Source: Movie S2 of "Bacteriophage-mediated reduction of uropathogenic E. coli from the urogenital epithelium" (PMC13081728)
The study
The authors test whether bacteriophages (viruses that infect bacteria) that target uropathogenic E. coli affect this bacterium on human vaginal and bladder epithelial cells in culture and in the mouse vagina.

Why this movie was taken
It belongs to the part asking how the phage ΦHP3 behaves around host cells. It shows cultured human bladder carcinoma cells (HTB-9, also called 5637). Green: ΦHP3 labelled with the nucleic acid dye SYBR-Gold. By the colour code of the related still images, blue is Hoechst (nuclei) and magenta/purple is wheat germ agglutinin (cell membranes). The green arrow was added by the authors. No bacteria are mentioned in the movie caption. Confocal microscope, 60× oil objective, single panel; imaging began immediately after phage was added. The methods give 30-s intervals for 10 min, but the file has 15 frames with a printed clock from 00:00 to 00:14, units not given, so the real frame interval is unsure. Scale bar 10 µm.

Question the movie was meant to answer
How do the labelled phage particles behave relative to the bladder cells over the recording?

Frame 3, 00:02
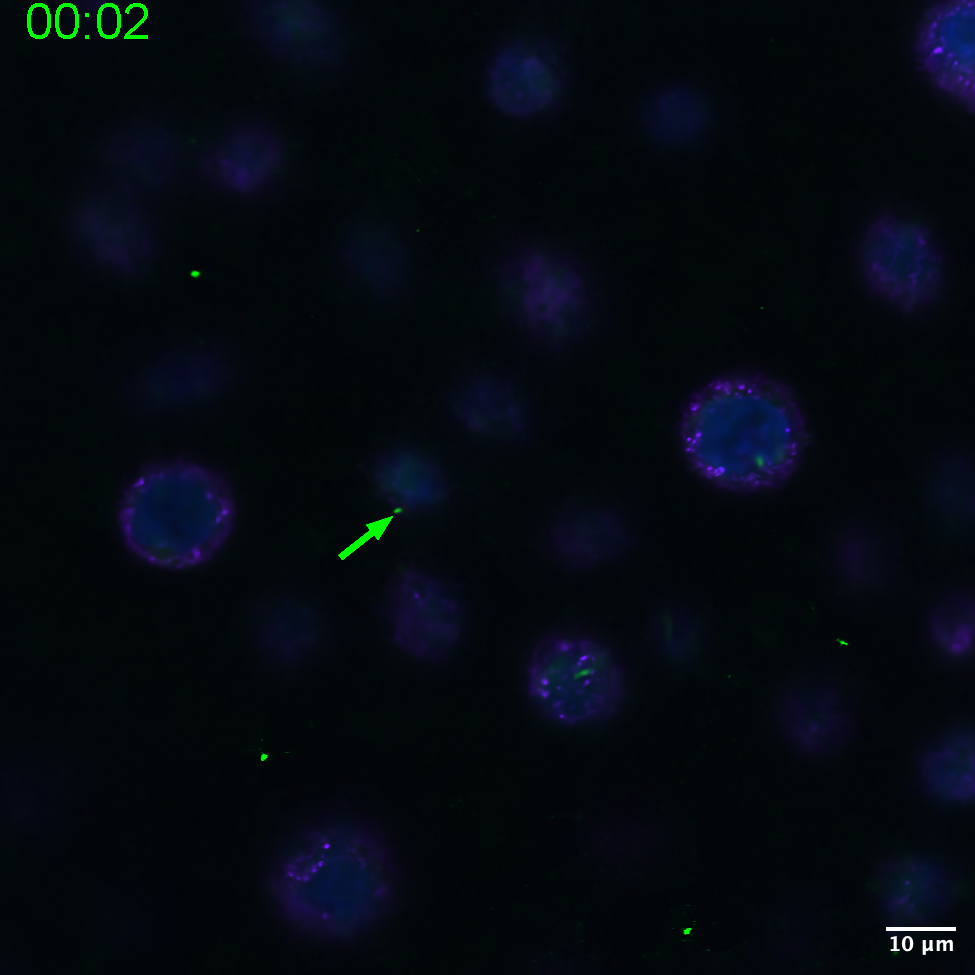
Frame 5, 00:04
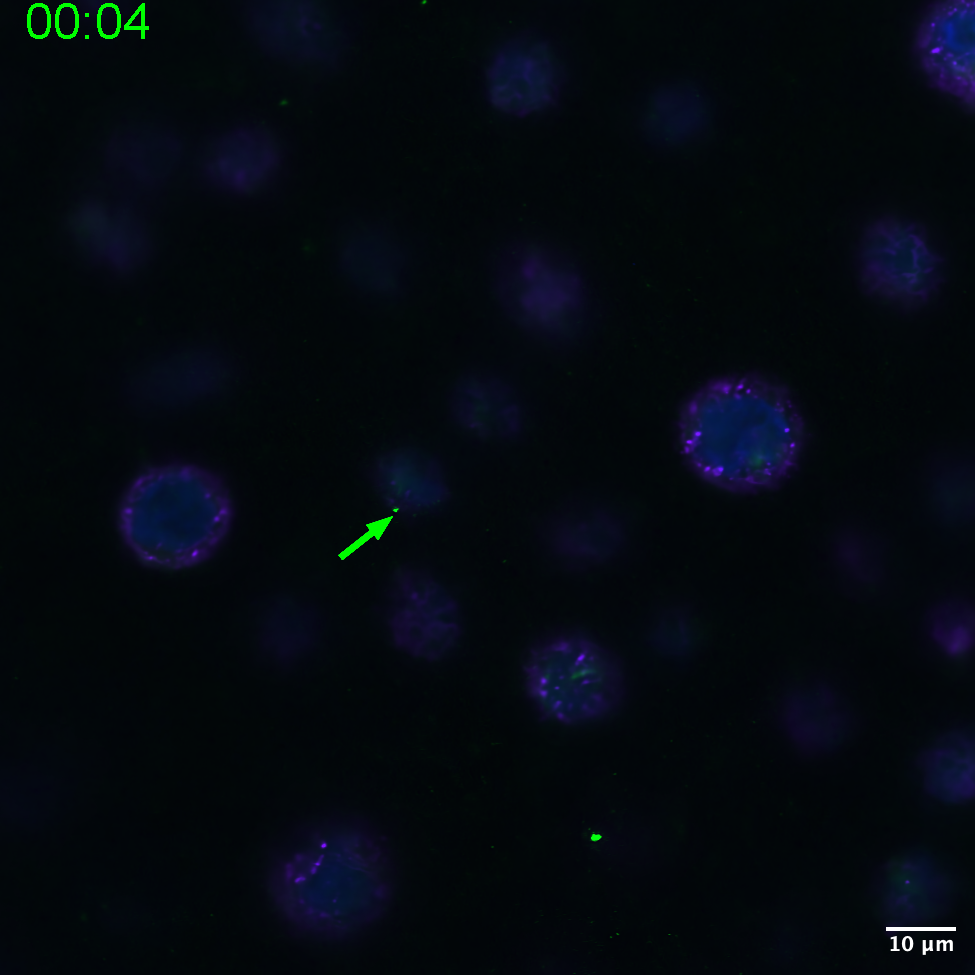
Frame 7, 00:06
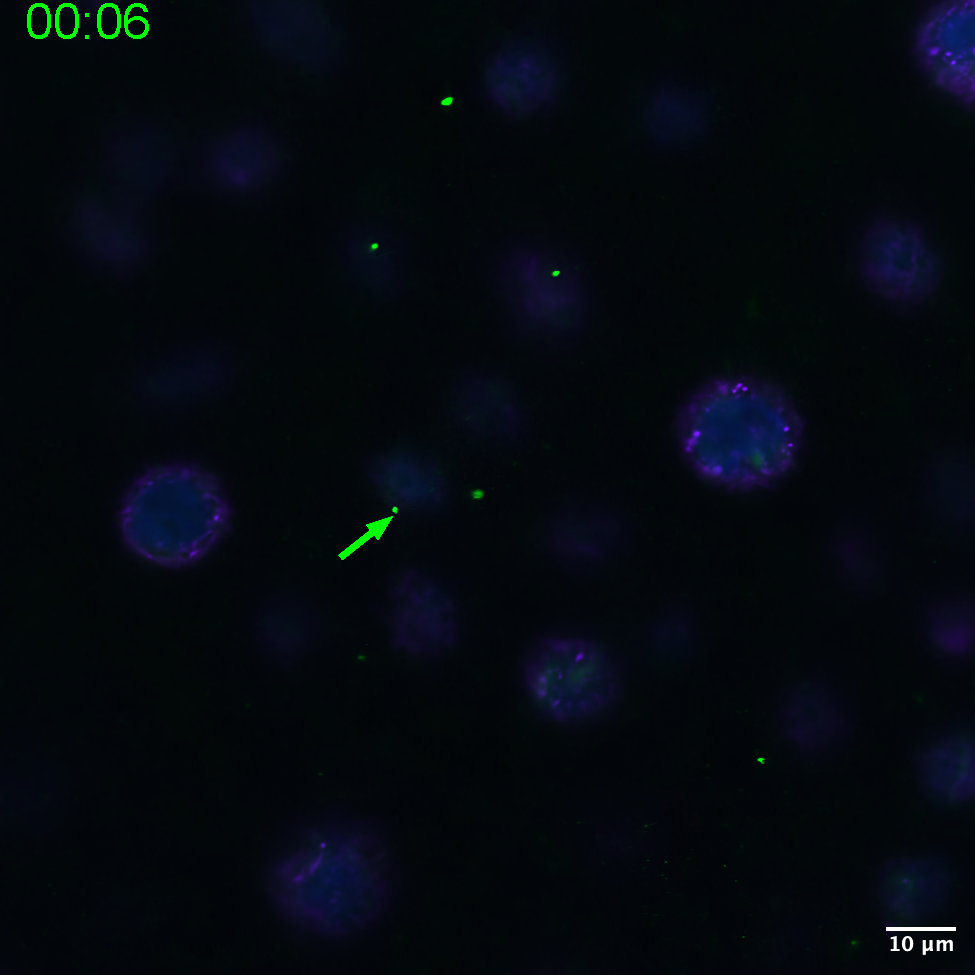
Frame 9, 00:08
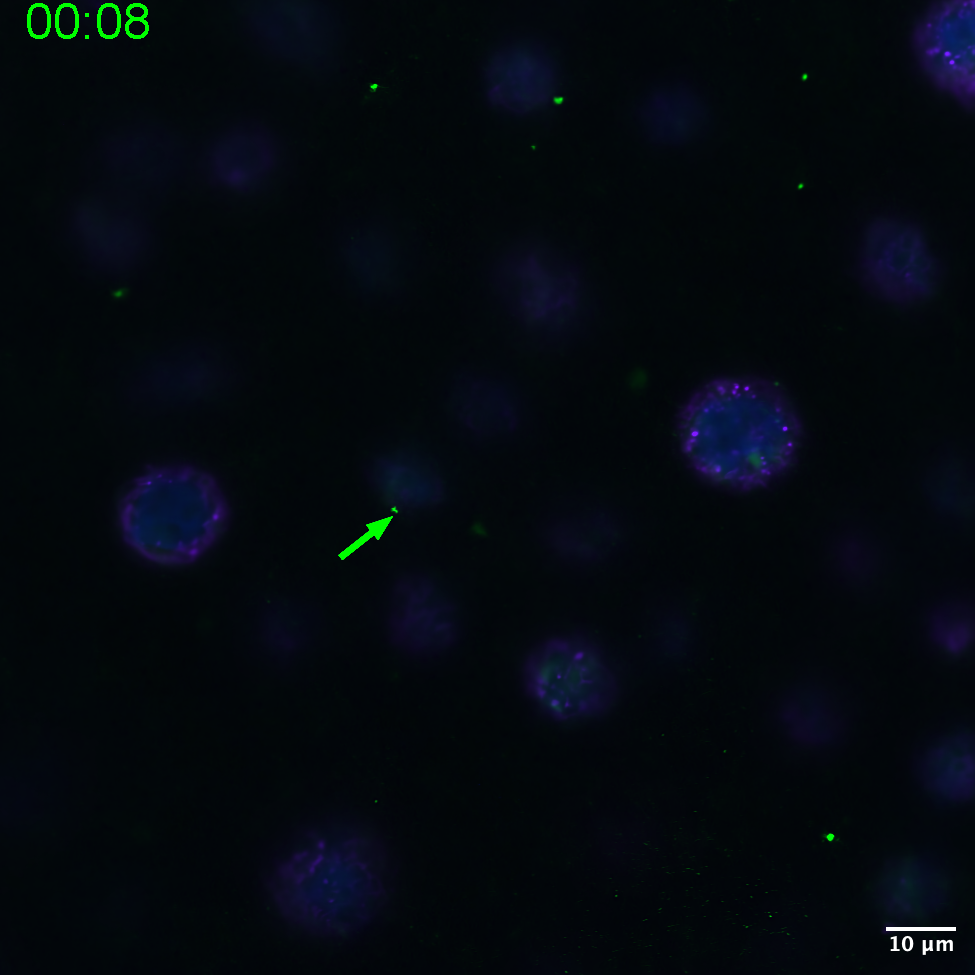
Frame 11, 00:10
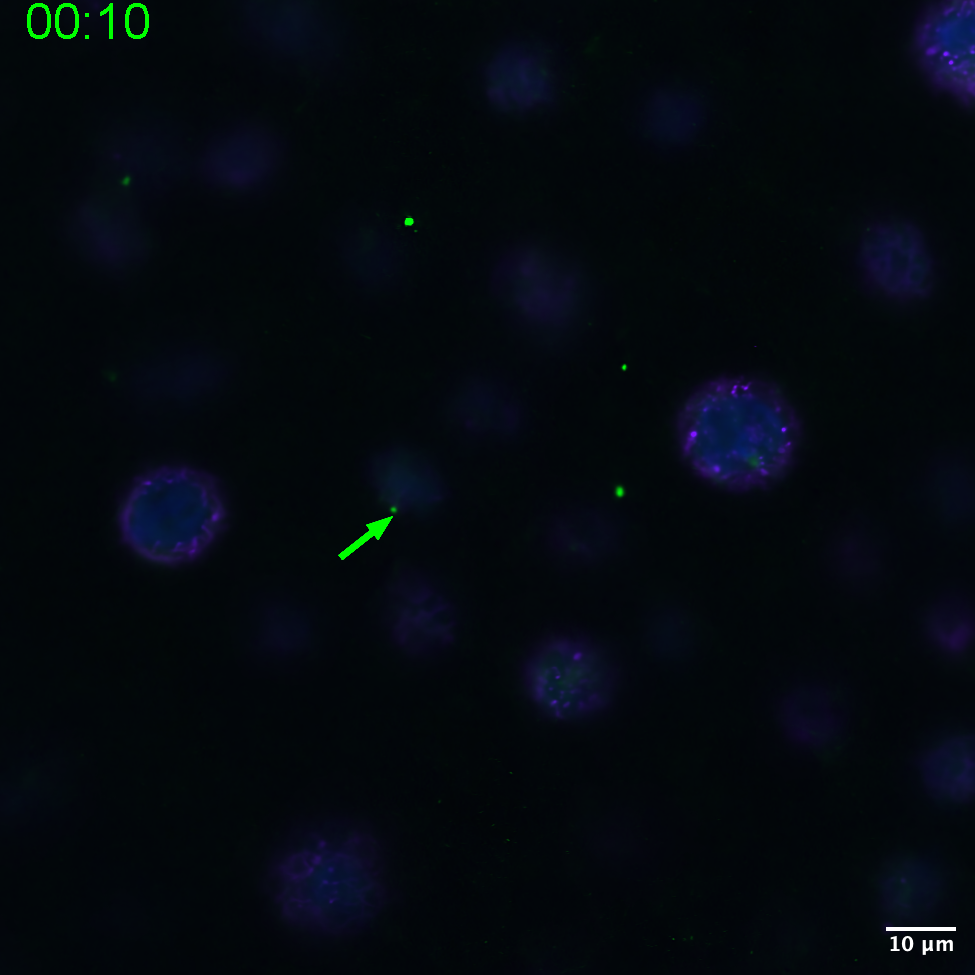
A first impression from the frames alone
Frame-to-frame near-matches could reveal the real interval or show that the bright particles are clumps. Seen, by eye: several other pairs lie about 1-9 µm apart in consecutive frames: lower left at 00:02-00:03, upper middle at 00:06-00:07, far left at 00:07-00:08, upper left at 00:10-00:11, lower left at 00:12-00:13 and the right edge at 00:13-00:14. This seems more than random placement would give. Known: a particle near 0.1 µm in water diffuses at a few µm²/s, so over 30 s it would typically move about 20 µm sideways and leave the plane. Inference: if the pairs are real, either the interval is only a few seconds or less, or the bright objects are slow aggregates nearer 1 µm across, or the medium is viscous. The first would make the arrowed phage's retention last only seconds to a minute; the second would make it possibly a clump too. Linking only near neighbours biases step size downward.

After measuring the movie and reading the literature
Drifting phage specks may reappear too close
In one movie, 11 pairs of bright virus-labelled specks lay within 10 µm in successive frames where chance gives about 4, which single viruses filmed every 30 seconds would rarely do, but the excess shrinks under stricter counting and the movie cannot tell whether the specks are clumps or the frames are closer in time.

The limits come first. The cause of the near-matches could not be tested: there are no timestamps, no sizing of the labelled stock, and the only other movie has too few free particles. One test also went against every simple explanation, as described below.

In this movie most green specks are not bound; they drift between bladder cells and usually change place completely between frames. The first reader saw that some reappear nearby. All six pairs named are there, 1.0-6.0 µm apart. Over 55 detections in 15 frames, 11 successive-frame pairs lie within 10 µm, against 4.0 for shuffled frames (p 0.0006). That strength depends on counting dim, defocused discs, a choice made after a first borderline result (p 0.054). With bright peaks only, it is 6 against 2.7 (p about 0.03). One possible object in frames 11-15 gives 4 of the 11 pairs; without it, 7 against 3.2 (p 0.02) remain, though the closest pairs, within 5 µm, still stand out at 5 against 0.9. Both halves of the movie show an excess.

Single T4-sized phages, to which HP3 is similar, move at 2.6-3.4 µm²/s. Filmed every 30 s they would give 11 or more pairs in 0-3% of simulations. If the excess is real, some objects are slower and larger, or the frames are seconds apart. But slow particles should also leave near pairs two frames apart, and only 1 was seen against 3.7 by chance. No simulated speed reproduced both counts in more than 0.75% of runs. The excess may therefore be inflated, or the particles mixed.

Other clues do not decide. Caption and Methods say 30 s, which favours larger objects. The 3.7 specks per frame match about four single phages expected from the nominal dose, which argues against heavy clumping. Free spots look wider than the arrowed spot, but bound spots in the other movie are as wide, so width is no proof. The clock merely counts frames.

I give slow larger objects about 40%, a shorter interval 25% and chance plus counting choices 25%. The idea that the arrowed phage is a clump, or held only for seconds, is untested.

The source text read, its supplement text, Figs 2-4 and Supplemental Fig. 1 do not report this. Clumping of T4 is known. At most this is a caution for one movie; timestamps or sizing of the stock would settle it.

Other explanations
Single phages filmed every few seconds, about 25%. For: 8-16 µm² divided by 2.56-3.40 µm²/s gives 2.4-6 s (0.6-12 s for the wider range); the count per frame suits single phages. Against: stated 30 s; same failed joint test. The printed clock is uninformative: it counts frames (15 and 11 frames, not the 21 of a 10 min, 30 s series), and Methods mention extracted sub-stacks.
Chance plus choice of detection settings, about 25%. For: p 0.03-0.05 under bright-only settings, one movie, one possible object giving 4 of 11 pairs, no lag-2 excess. Against: 5 vs 0.9 pairs within 5 µm remains after removing that object (p 0.0003), and both halves agree.
Viscous medium, flow, or a mixture of fast and slow particles, about 9%. For: a mixture or flow might explain the poor joint fit. Against: fresh RPMI; not tested separately.
Fixed sites or file artefact, about 1%. Against: no lag-2 or lag-3 excess, no repeated frames.
Arrowed phage as a clump: not shown. It is not wider than the free spots, but the arrow overlaps its window.

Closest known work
Nearest opened: PMC5404661 (passages). T4 is single at 150 mM sodium (138 nm, 3.40 µm²/s) and forms reversible packages of 20-100 virions, average about 0.5 µm, in low salt. Same: T4-like phages can become larger, slower particles. Differs: no host cells, no HP3, no SYBR Gold movie. What would be left as new is only that a labelled HP3 preparation over bladder cells may contain such particles, and this is not shown.
PMC12889154 (opened, passages): free fluorescent T4 tracked at 2.56 µm²/s; differs in fast imaging on bacteria.
PMC10726995 (opened, passages): phage stocks aggregate by light scattering; no cells.
PMC5388864 (opened, passages): HP3 dimensions by cryo-EM; no motion.
PMC9569847 and PMC5698557: not opened, abstract openings only (T7 landing on bacteria; phage transcytosis).

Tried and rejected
Brightness-only detection: borderline. Flux-only list: included cell-edge residues such as (301,22) in f1-2, replaced. Analytic fit: best near 16 µm² per frame, log-likelihood gain only 2.1-2.9. Joint one- and two-frame simulation test: failed for all simple diffusion models. Line-to-line jitter (0.056 µm free, 0.066 arrowed): uninformative without line time. Spot width as proof of clumps: withdrawn, since bound S1 spots are as wide. Faint 1-2 row specks (193 in S2, 17 in S1, 40 in f9; local burst, no rise in median green): noise or fast particles, unresolved. Printed clock as timer: rejected. Wrong file name at a check.

